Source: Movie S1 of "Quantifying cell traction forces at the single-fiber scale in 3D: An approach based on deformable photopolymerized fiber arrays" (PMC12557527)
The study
The authors use two-photon polymerization to print layers of thin suspended hydrogel fibers that cells can bend, and develop image analysis and mechanical modeling to work out 3D cell forces from fiber deflection.

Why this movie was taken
It is part of the first tests of the scaffold with adherent cells. An NIH/3T3 mouse fibroblast expressing Lifeact-GFP (labels F-actin) is filmed on a scaffold with two layers of fibers printed at right angles, about 10 µm apart in z. Fibers are 80 µm long, made with low exposure to be soft, and coated with fibronectin carrying a far-red dye (shown red). Cell color codes height: purple = lower plane, blue = upper plane. Single panel, spinning-disk microscopy, 61 frames over 15 h (about 15 min apart, inferred from the frame count); the printed clock runs from 00:00 to 15:00, read as h:min. Scale bar 20 µm.

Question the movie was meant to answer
How does a single fibroblast behave on a two-layer array of suspended fibers over hours, in shape, position and layer occupied, and what happens to the fibers?

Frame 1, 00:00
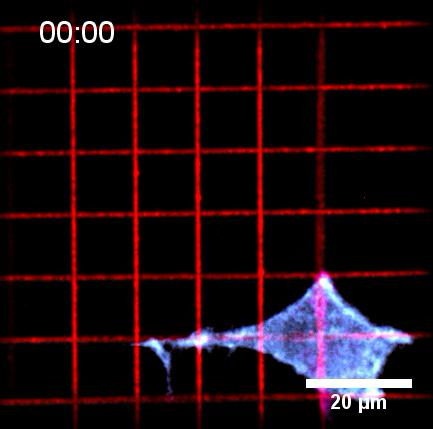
The system is one NIH/3T3 fibroblast on a suspended, fibronectin-coated scaffold whose soft fibers act as both footholds and force sensors. In fibroblasts generally, integrins bind fibronectin and connect it through focal adhesions to actin; polymerization pushes protrusions outward while myosin II pulls the adhesions inward. With two crossed layers about 10 µm apart, the cell can choose which fibers to grip and at what height, and any unbalanced pull should bend them. Lifeact reports F-actin only, so adhesions and myosin activity must be inferred.

The fibroblast is already well spread and anchored at several points. Its body spans several openings, with pointed corners ending at or near fibers and inward-curved margins between them, the shape expected of a contractile cortex held at discrete adhesions. Actin is enriched at those corners and along the margins. A process roughly 25 µm long follows one fiber away from the body, brightening where it meets a crossing fiber, and near its tip a thin branch spans open space toward the neighboring parallel fiber, probably exploring for another foothold. The height code puts most of the cell toward the upper plane, but lower-plane F-actin already marks one crossing fiber under the body, so the cell probably holds both layers. The fibers remain nearly straight, so the forces are probably small, balanced, or partly directed out of plane. Direction of travel cannot be read from one frame.

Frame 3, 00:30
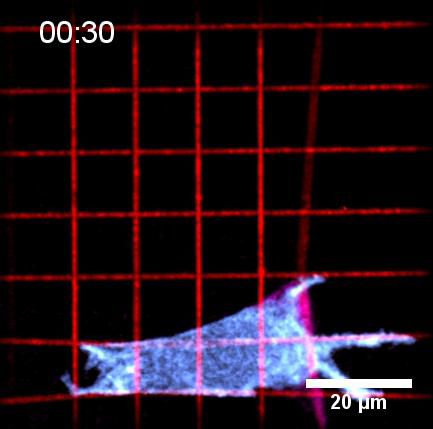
The fibroblast is now crawling along two parallel fibers, with its former thin process as the front. By 00:15 that process had widened into a sheet reaching the neighboring fiber, which supports the guess that its side branch was exploring. By 00:30 the front has advanced about 13 µm as two prongs, and the body fills most of the gap behind them. The rear margin has drawn forward while two actin-rich tails stay at their original ends, so the rear adhesions probably still hold as contraction hauls the body onward.

The fibers now report clear pulling. The crossing fiber under the rear is bent about 3–4 µm toward the direction of travel, with lower-plane Lifeact signal along it, so the cell probably grips the lower layer there. The two guiding fibers draw slightly toward each other, consistent with contraction across the cell. Myosin II probably drives both deflections, although the crossing fiber could also be dragged passively by still-attached cortex.

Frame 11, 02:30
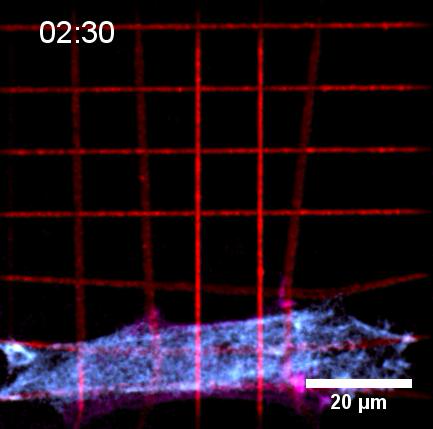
The fibroblast has stopped crawling and now spreads in both directions, contracting between two ends. Its rear kept retracting between the tails at 00:45. By 01:15, the front had advanced about 12 µm to the fibers' ends, yet a lacy, actin-rich sheet had refilled the rear. Its tail adhesions probably held and seeded new protrusion, so the cell stays stretched over almost the whole 80 µm span.

The crossing fibers now bend inward from both sides: the rear one moved about 3 µm further by 01:15, and one nearer the front about 3 µm between 01:45 and 02:15. This makes centripetal contraction, probably by myosin II, a better reading than my earlier passive drag. Lower-plane Lifeact at these fibers suggests that the cell grips both layers, while the two central crossing fibers stay straight, either ungripped or balanced. A neighboring parallel fiber is pulled about 3–4 µm toward the cell and fades toward it but not at its anchored end, as expected if it is also displaced in height. The bent crossing fibers instead dim along their whole length, which a local pull in height does not explain.

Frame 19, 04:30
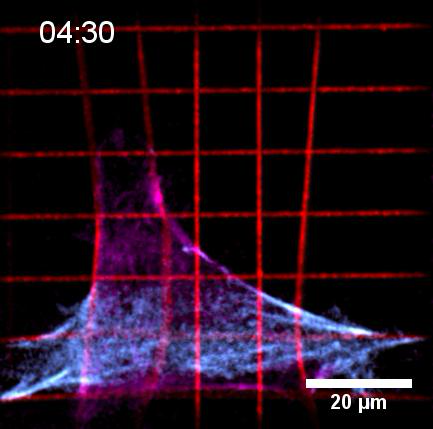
The fibroblast is turning a right angle and moving its leading front onto the lower layer, while its upper-layer ends stay anchored. By 02:45 it had let go of the neighboring parallel fiber, which sprang straight and brightened. That elastic recovery supports a height displacement as well as bending.

From 03:15, small lower-plane prongs climbed two adjacent crossing fibers, and a thin sheet filled the gap between them, gaining roughly 28 µm by 04:30. Branched actin growth probably drives this, with adhesions on both fibers guiding it. The sheet now passes several parallel fibers without bending them, so it probably slides beneath them.

A long actin-rich edge, rising from lower to upper plane, links the new front to the far tip, probably as a contractile cable. The two crossing fibers under the front have shifted a further 3–4 µm toward that tip, while the opposing crossing fiber has partly relaxed: the cell's pull is being redistributed. The two central crossing fibers stay nearly straight under the cable, suggesting little net pull there.

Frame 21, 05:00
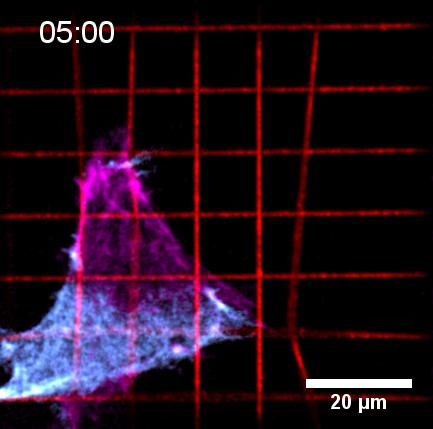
The fibroblast has lost its far anchorage and recoiled, leaving the lower-layer front and the opposite upper-layer end as its main footholds. At 04:45 the far tip still held, although the margin beside it had already pulled off the neighboring guide fiber. By 05:00 the tip had retracted about 30 µm, leaving a shortened, roughly triangular body, probably because adhesions failed under myosin tension.

The two gripped crossing fibers sprang back by up to about 4 and 8 µm; the second is now straight and the first keeps a bend of about 2 µm. This supports the idea that the cable was pulling them toward the far tip. The opposite crossing fiber, however, stays bent about 5–6 µm from its expected line, with its kink where it crosses an upper fiber. A faint strand of cell reaching toward it may still hold it, or the two fibers may have stuck together.

The front has barely advanced but is denser in F-actin, and short upper-plane projections now reach out beside the next parallel fiber, probably testing that layer.

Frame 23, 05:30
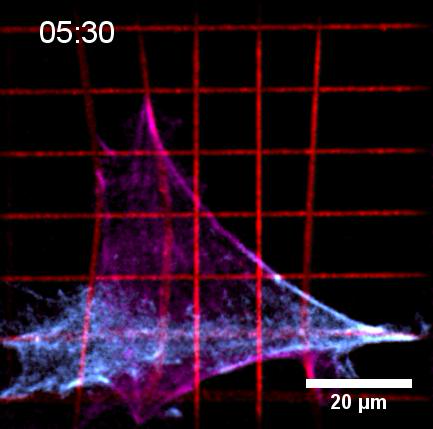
The fibroblast has rebuilt its lost far end and is again stretched between the two layers. By 05:15 it had re-extended about 30 µm along the same upper guide fiber, roughly 2 µm/min. Actin polymerization probably drove this, perhaps guided by the faint strand left behind.

An actin-rich edge again joins the lower front to this tip, and the two gripped crossing fibers have bent back toward it by about 3 and 6 µm. Their recoil and reloading with the far end strengthen the cable interpretation. The opposite crossing fiber has relaxed by about 2 µm, arguing against permanent sticking; lower-plane F-actin lies along it.

Meanwhile, upper-plane projections gripped a third parallel fiber at 05:15 and pulled it about 4 µm inward, but by 05:30 it had sprung straight, probably because young adhesions failed. The lower front still advanced about 6 µm, narrowing to a point on one fiber.

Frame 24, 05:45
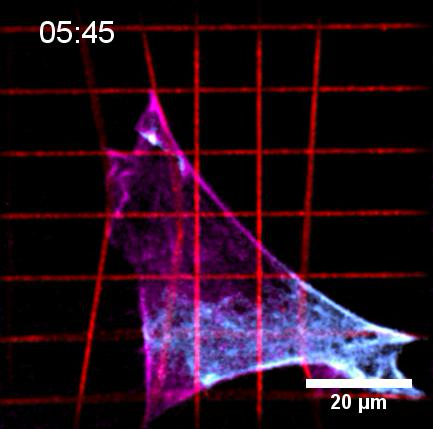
The fibroblast has given up its upper-layer end opposite the far tip. Within 15 min that broad sheet withdrew about 27 µm, off both guide-fiber ends and clear of the first crossing fiber there, while the lower-layer front held. Its adhesions probably failed under myosin-driven tension, but sheet collapse could also contribute. The new margin is nearly straight and actin-rich, mostly in the lower plane, and ends at a corner still near the second crossing fiber, suggesting a taut edge held by lower-layer adhesions.

The two gripped crossing fibers have moved a further 2–3 µm toward the far tip, as expected if the lost end had been pulling against it. The far end also reinforced itself: its short branches have become a sheet that reaches the second guide fiber, regaining the foothold lost by 04:45.

The front tip gained only 1–2 µm, but upper-plane F-actin patches have appeared just behind it, probably ruffles or probes toward the upper layer.

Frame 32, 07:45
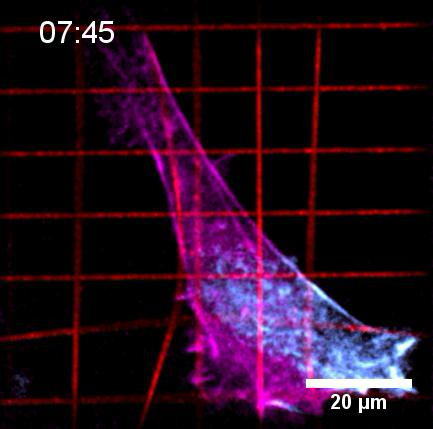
The fibroblast has moved more of itself onto the lower layer while its upper-layer far tip stays anchored. By 06:30 the front had gained about 13 µm and reached the ends of both gripped crossing fibers.

From 06:30, lower-plane F-actin replaced the upper-plane margin at the opposite side. A thin sheet filled the arch between strands along the crossing fibers by 07:00, then reached the central ones, where it ends in an actin-rich point. Branched actin growth probably drives this new base. The third crossing fiber has stayed dim since 06:45 though still straight; it dims evenly along its length, so the cell may have shifted it slightly out of focus, but a pull in height is not shown.

The front is weakening: from 07:00 it gave up the first crossing fiber step by step, and that fiber relaxed from about 6 to 1 µm over 45 min rather than snapping back. A narrow neck and a lacy, frayed end remain. Load has passed to the second fiber, now pulled about 9 µm from its line and sharply kinked at the cell margin, with its lower half newly freed. One upper guide fiber is also pulled 3–4 µm toward the front, consistent with contraction acting across both layers.

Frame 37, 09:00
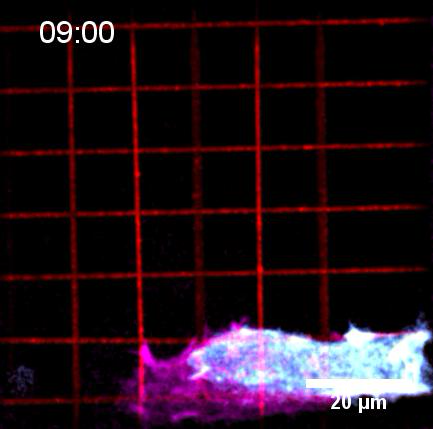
The fibroblast has lost its lower-layer front and snapped back into a compact body stretched along the upper guide fibers, nearly halving its projected area. The frayed front withdrew its lacy side sheet from 08:00 and thinned to a taper with actin-rich margins. From 08:15 the second crossing fiber eased from about 9 to 7 µm of bending, so the front was already losing load, yet its tip held until 08:45. By 09:00 it had recoiled about 55 µm, at least 3.6 µm/min. Tension probably concentrated on fewer adhesions as the front narrowed, until they failed under myosin pull.

The second crossing fiber sprang back by about 6 µm, keeping a bend of about 1 µm, and the pulled guide fiber by about 4 µm, so both were still elastic and loaded by the cell.

The new base had prepared a refuge: by 08:15 its lower-plane sheet had reached the second crossing fiber, where an actin-rich point remains. The far tip also survived, after briefly retracting and regrowing. Upper-plane F-actin is brighter, probably because the cell has shortened and thickened. The third and fifth crossing fibers are dim but straight; the cause cannot be read from this view.

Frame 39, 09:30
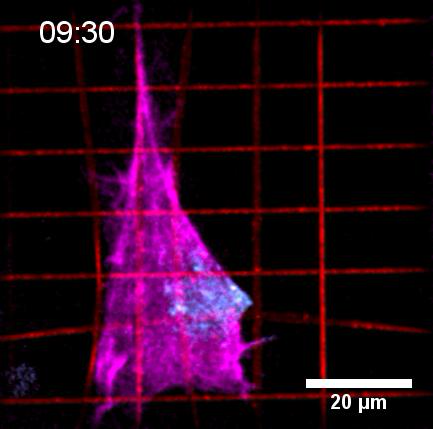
The fibroblast has reversed the balance between its ends: it rebuilds a lower-layer front and withdraws the upper-layer tip. By 09:15 a thin, frayed protrusion had extended about 35–40 µm between the second and third crossing fibers, above 2 µm/min, and by 09:30 its tip passed their ends. Actin polymerization probably drove this, perhaps helped by material and tension released in the recoil.

The far tip narrowed to a taper by 09:15, then retracted about 28 µm to a blunt corner. The fifth crossing fiber, now clear of the cell, regained its brightness, so its dimming was reversible and probably depended on the cell.

The cell now squeezes its new track: the first and third fibers bow inward about 4–5 µm while the second, in the middle, stays nearly straight. One guide fiber is pulled about 3–4 µm toward the new front and fades near the cell but not at its ends, so the upper layer probably remains gripped and is drawn in height as well.

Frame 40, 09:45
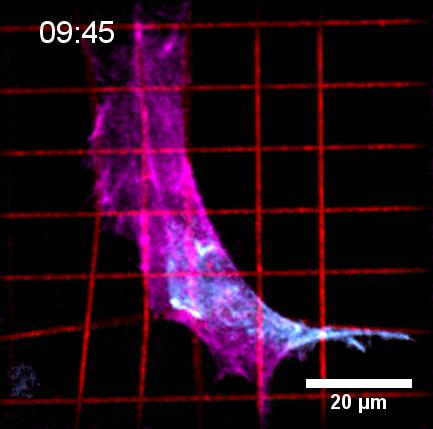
The fibroblast is again extending in two directions, along both layers, while dismantling the base between them. Along the displaced guide fiber, an upper-plane protrusion has gained about 31 µm in 15 min, past the fifth crossing fiber without bending it. A thin projection pointing the same way at 09:30 was perhaps its pioneer.

The lower-layer front has widened from a taper into a lacy sheet between the first and third crossing fibers, probably by branched actin growth. The base has pulled clear of the first fiber's lower half, which has swung outward; the fiber still bows inward at the front, so the cell grips it there. The third fiber has relaxed about 2 µm.

A lower-plane strand now follows the fourth fiber, which has brightened again after dimming at 09:30, although it stayed straight throughout. The guide fiber's far half has partly straightened, but its other half remains pulled about 4 µm toward the front, so contraction probably still couples the layers.

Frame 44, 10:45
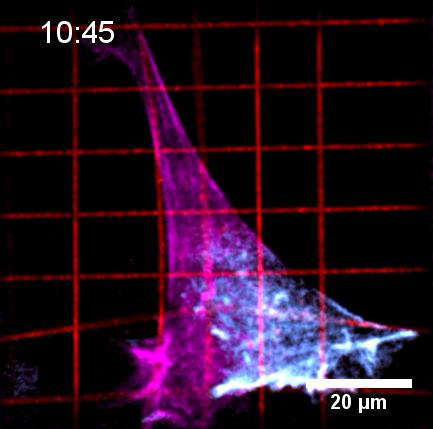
The fibroblast has transferred its spreading from the lower-layer front to a rebuilt, broad base spanning both layers. By 10:00 it had withdrawn the fourth-fiber strand and sent a lower-plane sheet about 15–20 µm along the second and third crossing fibers. The sheet reached the second guide fiber by 10:15, then sprouted actin-rich points toward the first crossing fiber. Meanwhile the upper-layer tip, branched at 10:00, filled in as a lacy sheet now ending in a dense F-actin edge near that guide fiber. Branched polymerization probably drives both expansions.

The lower front narrowed in turn. It released the first crossing fiber between 10:15 and 10:30, letting it spring straight by about 3 µm, and is now a taper along the second. That fiber is bent about 5 µm toward the upper-layer tip, alongside taut, actin-rich margins, as expected if myosin II tension now falls on fewer front adhesions. The displaced guide fiber stays pulled toward the front, while the second stays nearly straight, so its new contacts bear little net in-plane load.

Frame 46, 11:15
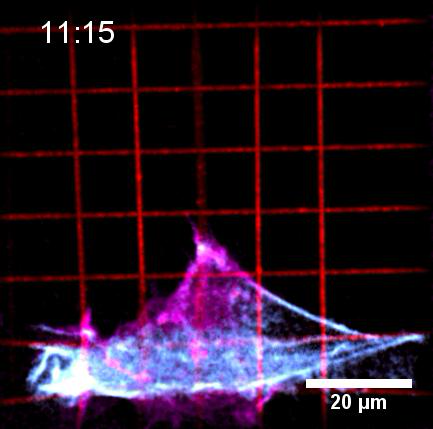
The fibroblast has again traded its lower-layer front for an upper-layer end, and now lies stretched about 75 µm along both guide fibers, close to its early span. By 11:00 its upper-plane, F-actin-rich edge had run about 15 µm along the second guide fiber while the tapered front still held. By 11:15 the edge had advanced some 20 µm more, beyond the first crossing fiber, and the front had recoiled roughly 40 µm to a point on the third. Polymerization probably drove the advance. The growing end may have added to the myosin tension on the front's few adhesions, though these were already weakening.

The second crossing fiber sprang back about 3 µm and the displaced guide fiber about 4 µm, supporting the idea that the front had carried both loads. The first crossing fiber now bends about 2 µm inward beside dense F-actin and a small lower-plane spike, so the new end probably grips both layers. Taut actin-rich margins converge on the opposite tip, suggesting contraction between the two ends.

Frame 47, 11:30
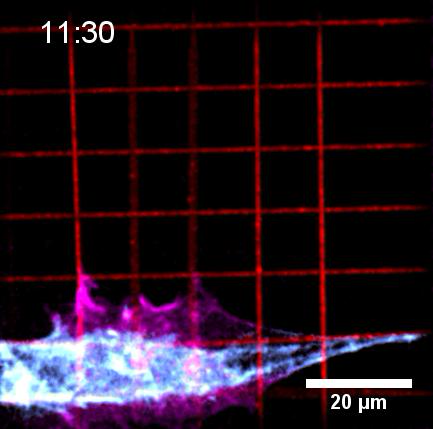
The fibroblast is shifting onto the upper guide fibers, drawing in what remains of its lower-layer front while its new end keeps advancing. That end has grown at least 5–6 µm and now leaves the field, while the opposite tip still holds at the guide fiber's end, so the cell spans at least 80 µm. Its trailing half has narrowed to a taper.

The front's dense point on the third crossing fiber has withdrawn about 10 µm. Its taut edge to the trailing tip is now a faint strand, suggesting that this cable loses actin when its lower anchorage weakens.

The cell still uses the lower layer, however: its spike on the first crossing fiber has grown about 8 µm, supporting my view that the new end grips there. The second and third fibers shift 1–2 µm toward that end, so contraction probably reaches them. The second also dims evenly along its length, for a reason this view does not show.

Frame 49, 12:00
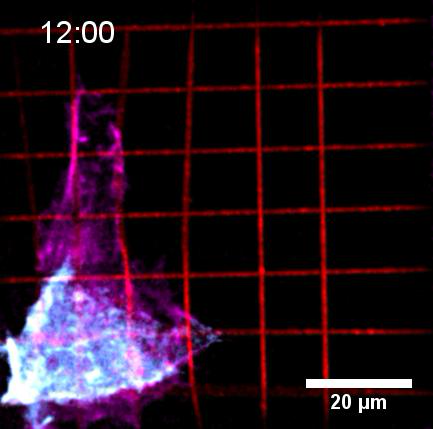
The fibroblast has again traded an upper-layer end for a lower-layer front. Its trailing tip recoiled about 25 µm by 11:45 and 12–14 µm more by 12:00, probably as thinning adhesions failed under myosin tension. The guide fiber relaxed by less than 1 µm as the tip let go, so the tip had carried little net in-plane load; by 12:00 the fiber is instead bent 1–2 µm toward the new front. The opposite end also drew back from the field edge to a dense, concave F-actin margin, leaving a compact body.

The lower-plane spike on the first crossing fiber became a two-pronged front along the first and second fibers, gaining about 35 µm at over 1 µm/min. Polymerization probably drives it, with a thin sheet filling the gap behind the prongs.

The front's load now shows in the lower layer: the second fiber bows about 3 µm inward, and a further fiber outside the first is pulled about 5 µm toward the cell. The fourth fiber dimmed as the tip crossed it, then recovered, so the dimming probably depends on contact.

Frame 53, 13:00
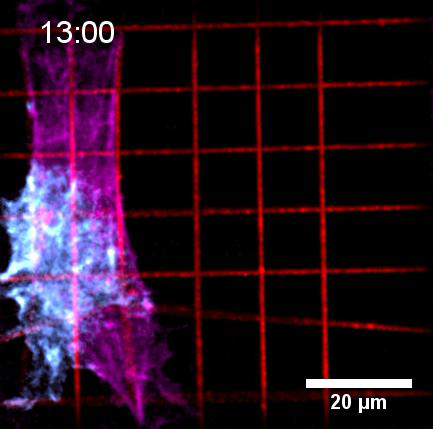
The fibroblast has re-oriented along the lower layer, turning its long axis through a right angle while keeping its body attached to upper fibers. The two-pronged front widened onto the outer crossing fiber by 12:15 and left the field by 12:30, gaining at least 14 µm. Upper-plane cell body then followed by roughly 18 µm, and an actin-rich point formed along the second fiber at the opposite end, so the cell spans at least 80 µm.

The front's outer and second fibers bow inward while the first, between them, stays nearly straight, as expected if myosin II contracts a sheet held at both margins. From 12:30, the guide fiber followed by the old tip is also pulled about 4–5 µm toward the front, so the upper layer still carries load.

That tip probed outward again at 12:45, then withdrew. The third fiber straightened by about 2 µm; it dimmed at 12:45 while the tip touched it and brightened by 13:00, so the effect of contact was reversible. The dense concave margin became lacy and ragged, probably as its actin cable disassembled.

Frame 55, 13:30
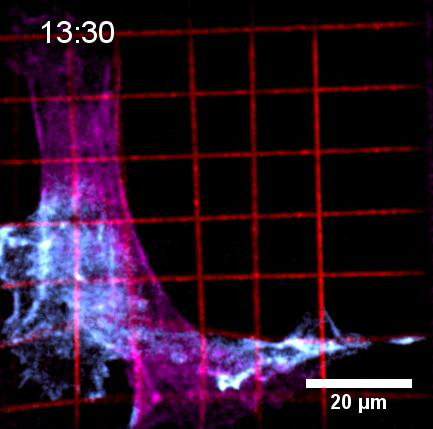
The fibroblast is opening a third direction of growth, away from its lower-layer axis. By 13:15 a branched, upper-plane process had followed the displaced guide fiber to the fourth crossing fiber. By 13:30 it had thickened, passed the fifth with a further 20 µm of continuous growth, and left a detached-looking patch at the guide fiber's end, perhaps joined by a strand too thin to see. Polymerization along the fiber probably drives it. Below it, a lower-plane spike on the third fiber has broadened into a sheet reaching past the fourth.

The original front is losing its grip. Its margin has peeled off the outer crossing fiber, which has relaxed outward by about 2 µm, and its end is fainter. The guide fiber has straightened by about 2 µm beside the new process, so its load is being redistributed. A concave, actin-rich edge now joins the old front to the third fiber, probably a contractile cable; that fiber stays nearly straight, suggesting little net in-plane load there.

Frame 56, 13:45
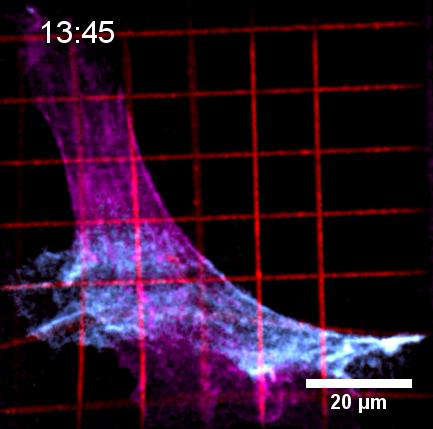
The fibroblast is shifting its body toward the new upper-layer process, away from the old lower-layer front and the upper-plane margin. The process has joined the detached-looking patch at the guide fiber's end, supporting an unseen link, and widened into a sheet. The corner between process and front has filled by about 14 µm along the third crossing fiber, probably through branched polymerization plus forward movement of cortex. A continuous actin-rich edge now rises from the old front to the new tip, suggesting that the cable has re-anchored there.

The opposite margin has retreated about 5 µm, leaving lacy remnants, and the point along the second fiber has withdrawn. That fiber has straightened, shifting about 2 µm, so the front's edge has probably released it. The third fiber has dimmed evenly along its length with little sideways shift, so cell contact there changed without adding a clear pull. The displaced guide fiber remains kinked 4–5 µm beside dense F-actin, showing that the retreating side still pulls.

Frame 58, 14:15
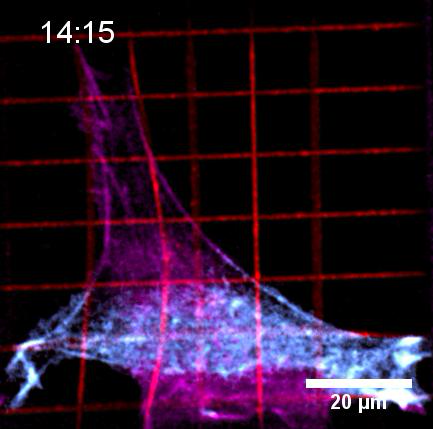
The fibroblast has re-extended the upper-plane margin I described as retreating, so it now spans nearly 80 µm along the displaced guide fiber while its old lower-layer front thins. By 14:00 a sheet with dense F-actin had refilled that side; by 14:15 it had narrowed to a forked end reaching toward the next parallel fiber. The opposite tip widened from a point into a blunt, actin-rich sheet, probably through branched polymerization. The guide fiber's kink relaxed by about 5 µm, suggesting that pulls on it are now better balanced.

A second lower-plane sheet now fills the space between the second and fifth crossing fibers and leaves the field. The fifth fiber has dimmed evenly while staying straight, probably in response to this contact, but with no measurable sideways pull.

The old front has tapered to a point on the first fiber, and upper-plane cell body has withdrawn from it by roughly 11 µm. The second fiber now bows about 5–6 µm toward the cell's middle, as expected if myosin II contracts against adhesions there.

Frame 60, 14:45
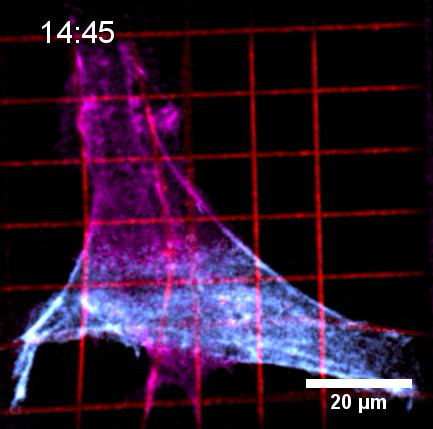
The fibroblast has revived its old lower-layer front while withdrawing the opposite lower-plane sheet. By 14:30 its strands had begun to fill in between the first and second crossing fibers, and the second had been dragged about 9 µm toward the cell's middle, the strongest bend since 08:15. By 14:45 the strands formed a lacy sheet roughly 13 µm wide with dense F-actin at its outer end and a small patch beyond the second fiber. Branched polymerization probably drives this, and upper-plane body has followed by several µm.

The opposite sheet peeled away from the fifth fiber toward the third, leaving an arch held by two spikes on the second and third, probably as adhesions failed under myosin tension. The second fiber eased to about 7 µm over the same 15 min, as expected if its load fell. The freed fifth fiber has brightened, and so has the first.

The upper-layer tip still holds but has lost its dense F-actin, leaving taut margins, so it probably now anchors more than it protrudes.

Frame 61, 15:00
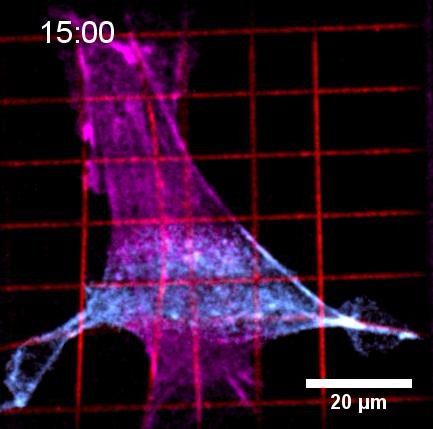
The fibroblast ends the movie extending both ways along the lower layer while its two upper-layer ends thin. The withdrawal of the opposite lower-plane sheet by 14:45 was temporary: within 15 min the sheet has filled the arch, gained at least 13 µm, left the field and spread to the fourth crossing fiber. That fiber has dimmed with little bending, so the contact exerts little in-plane pull. At the revived front, lower-plane F-actin has reached the third fiber, with a dense band at its outer end, so branched polymerization probably drives both expansions.

The upper-layer tip has collapsed to a bright F-actin bundle on the guide fiber with lacy remnants beside it, probably as lateral adhesions failed under myosin tension. The opposite end has frayed into strands. The front's margin has also peeled about 4 µm off part of the first fiber, leaving actin-rich patches.

The guide fiber remains pulled about 4 µm toward the front, so the cell still couples both layers. Over 15 h it has repeatedly exchanged footholds between them, without settling on one, while spreading its footprint about fourfold.

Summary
This fibroblast moves by a tug-of-war among several ends. In fibroblasts generally, actin polymerization extends protrusions, integrins grip fibronectin, and myosin II pulls the adhesions inward. Here Lifeact shows only the actin, while fiber bending shows the load.

The cell began spread mostly on the upper layer, crawled along two guide fibers (00:30), then stalled, stretched between two ends (02:30). By 04:30 a lower-layer front had grown at right angles to them. The far tip recoiled at 05:00 and was rebuilt by 05:30, and the opposite upper-layer end was lost by 05:45. The front snapped back about 55 µm by 09:00, regrew by 09:45, and gave way to an upper-layer end by 11:15. By 12:00–13:00 the cell had re-oriented along the lower layer again. It then added new upper- and lower-layer extensions, and at 15:00 it still held both layers. Recoils probably followed adhesion failure under tension, and regrowth probably came from polymerization. Despite the recoils, its footprint in the field rose from about 440 to 1,900 µm². Strands that reach the next fiber, fill in as sheets and then pull have also been described for fibroblastic cells on suspended nanofibers (PMC7374753).

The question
The fibroblast repeatedly changed shape, from spread polygon to elongated, triangular or L-shaped, without settling into directed travel. It used both layers, often at once, with actin-rich edges running between them (05:30, 09:45, 15:00). Fibers bent by up to about 9 µm toward the cell, mostly where it gripped them, and largely straightened on release, either abruptly (05:00, 09:00) or over tens of minutes (07:00–07:45), so they behaved mainly elastically. Several bent upper fibers faded toward the cell but not at their anchored ends, as expected if they were also displaced in height. Straight lower fibers dimmed reversibly along their whole length, which does not show such a pull.

The movie answers shape, layer use and in-plane bending clearly for this cell. It answers position only partly, because the cell leaves the field, and out-of-plane bending only indirectly. It gives no forces itself; the authors' force map of the same cell (Movie S6) reads about 15 nN of contractility at the start, about 165 nN near 04:30, and dips to about 115–125 nN around the 05:00 recoil and about 100 nN at 09:00. One cell cannot show what is typical.

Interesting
1. Loss of one end often accompanied growth of another (05:45–06:00, 11:15, 12:00). The ends may compete through membrane tension, a long-range brake on actin assembly in neutrophils (PMC4900667), or a shared actin supply. Confidence is low to moderate, since two ends sometimes grew together (09:45, 15:00) and the losses at 05:00 and 09:00 had no equal gain in the same frame. Cutting one end with a laser while imaging a membrane-tension probe would test this.

2. Lost protrusions often regrew quickly along the same fibers (about 30 µm by 05:15, 35–40 µm by 09:15). Leftover strands or adhesions may provide a memory, although the fibers alone could guide regrowth. Confidence is low to moderate. Imaging membrane and paxillin, and comparing used with unused fibers, would separate these.

3. Where a sheet spanned three fibers, the outer two bowed inward while the middle one stayed nearly straight (09:30, 13:00). The middle fiber may be gripped but balanced, or barely gripped. The pattern is clear, but its cause is not. Imaging paxillin, then cutting one sheet edge, would decide: a gripped, balanced fiber should shift toward the intact side.

